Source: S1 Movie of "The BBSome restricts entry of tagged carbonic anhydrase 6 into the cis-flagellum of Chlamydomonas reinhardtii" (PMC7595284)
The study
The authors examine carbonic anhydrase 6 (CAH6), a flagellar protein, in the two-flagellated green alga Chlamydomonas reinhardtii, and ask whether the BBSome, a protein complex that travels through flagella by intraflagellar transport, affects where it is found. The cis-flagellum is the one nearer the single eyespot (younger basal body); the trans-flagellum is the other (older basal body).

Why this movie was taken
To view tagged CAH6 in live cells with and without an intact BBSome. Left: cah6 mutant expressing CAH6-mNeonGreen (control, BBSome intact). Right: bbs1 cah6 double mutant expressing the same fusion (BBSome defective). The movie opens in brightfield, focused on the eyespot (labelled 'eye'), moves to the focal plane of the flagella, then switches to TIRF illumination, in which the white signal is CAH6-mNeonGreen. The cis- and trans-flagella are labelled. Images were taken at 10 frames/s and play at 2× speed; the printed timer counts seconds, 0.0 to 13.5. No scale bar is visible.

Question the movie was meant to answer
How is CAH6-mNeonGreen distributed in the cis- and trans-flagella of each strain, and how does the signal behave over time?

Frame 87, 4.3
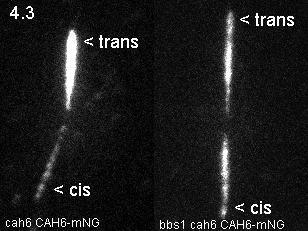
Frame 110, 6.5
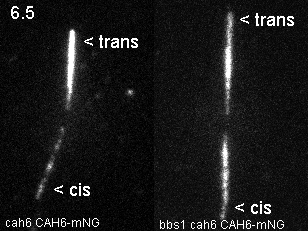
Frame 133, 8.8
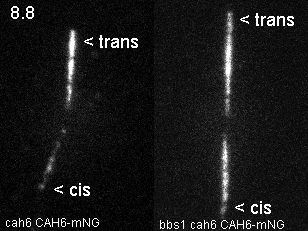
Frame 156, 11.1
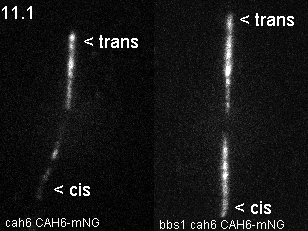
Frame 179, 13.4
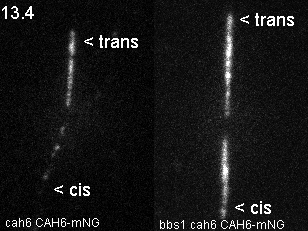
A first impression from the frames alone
CAH6 is strongly trans-biased in the control cell and evenly shared between flagella in the bbs1 cell. Seen: when TIRF begins, the control trans-flagellum is saturated while its cis-flagellum shows only sparse grains. Both bbs1 flagella are filled to similar brightness. Neither pattern equalizes or reverses by 13.5 s. Established: both flagella share one cytoplasm, and the BBSome rides IFT and removes some membrane-associated proteins. Inference: a transport adaptor present in the whole cell appears to act unequally on two sister organelles, so basal-body age may tune BBSome-dependent entry or export, or trans-specific retention may resist it. It is unexplained why trans keeps CAH6 although the BBSome is intact. One cell per strain is shown.

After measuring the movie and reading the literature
BBSome loss removes CAH6 preference for one flagellum
In the one control algal cell filmed, the older flagellum carries three to four times more tagged carbonic anhydrase than its sister, while in the one cell lacking a working BBSome the two match; the source paper already reports this difference from 41 and 115 cells.

First, what this movie cannot test. It shows one control and one bbs1 cell for about nine seconds. A BBS1 transgene rescue, matched exposure and BBSome traffic in each flagellum could not be examined. Cause and mechanism below come from the paper.

The observation holds in both cells. Trans exceeds cis in 94 of 94 control frames; in bbs1 it does so in 44 or 58 of 94, depending on method. Per unit length, control trans carries about four times the cis signal by tracing (mean 4.1) and 3.3-4.4 times by box, against 1.0 in bbs1. The bias persists after the heavy early clipping has gone.

Several measurements qualify this. The control ratio declines: to 0.71 of its start by box, with a weaker fall by tracing. It never approaches equality, but my earlier 'no trend' was wrong; fading toward background is a possible cause, untested. The control fades to a third while bbs1 keeps 84%, so total CAH6 cannot be compared between strains. A whole-flagellum bbs1 ratio of 1.4-1.6 came from a truncated cis trace.

The paper reports the finding as its headline and cites this movie for it. Ratios are about 3.7 in 41 control and 1.3 in 115 bbs1 cells. By my reading of the scatter plot, about 39 of 41 controls exceed 1. But bbs1 cells range from about 0.3 to 10. 'Evenly shared' is therefore true of the filmed bbs1 cell and of the median, not of every bbs1 cell: what is lost is the consistent preference for trans.

The reader's inference, that a cell-wide adaptor acts unequally on sister organelles, was already tested by the authors. Bias appears early in regrowth and returns after bleaching, and IFT of the protein is rare. In zygotes, the experiment the reader proposed, the empty trans-flagellum fills before the bbs1 cis-flagellum clears. These zygotes are few (7, 5, 7 and 4 per time point). I favour entry or delivery over export at about 65%; retention is not excluded. Cis blocking and trans delivery remain undecided. Basal-body age is hypothetical, and native CAH6 has not been localised.

Nearest known work is the source paper itself. A 2024 paper treats trans enrichment of CAH6 as known.

Verdict: observation confirmed in two cells; interpretation partly supported; nothing new.

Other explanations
1. BBSome export from cis only. For: BBSome exports PLD. Against: PLD clears within 30 min, CAH6 slowly and with rare, mostly anterograde IFT. About 15-20%.
2. Trans-specific retention, with the BBSome acting on it. For: slow turnover and the abstract's 'entry or retention'. Against: retention alone does not explain loss of bias in bbs1. About 15-20%.
3. Within entry/delivery: BBSome blocks cis entry, or delivers to trans. Undecided; the authors discuss both, the second supported by less CAH6 in bbs cilia. The dimmer bbs1 trans-flagellum here is not evidence, because exposure is not shown to match.
4. Uneven TIRF depth or tilt. Could change the size of this cell's ratio; not tested in the movie. Unlikely (below 3%) for the population, where cells were scored by eyespot.
5. Clipping or bleaching. Rejected as source of the bias, since it persists unclipped; may explain the later fall in ratio.
6. Tag or expression effect. Open: native CAH6 distribution is unknown.

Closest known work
Nearest, opened: PMC7595284 (source), the same result with cell counts and mechanism tests. Nothing is left as new.
PMC11098555 (opened at matching passages): states trans is richer in CAH6, citing Mackinder 2017 and Yu 2020; the passages contain no BBSome test.
Mackinder 2017 (not opened; the id tried is not in the open collection): per the source paper, CAH6-YFP lies mainly in one of the two flagella.
PMC7963478 (abstract only): BBS3 and BBSome remove PLD from Chlamydomonas cilia; export, no cis/trans claim in the abstract.

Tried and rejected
Clipping, frame repeats and choice of tracing or box as sources of the bias: none removes it. Absolute brightness between strains: dropped, unequal fading. Whole-flagellum bbs1 ratio of 1.4-1.6: dropped, truncated trace. My earlier 'no trend': withdrawn, the control ratio falls. Drop at frames 99-102: trans narrows and dims; focus, TIRF angle or fading, cause unknown. Mackinder 2017: could not be opened.

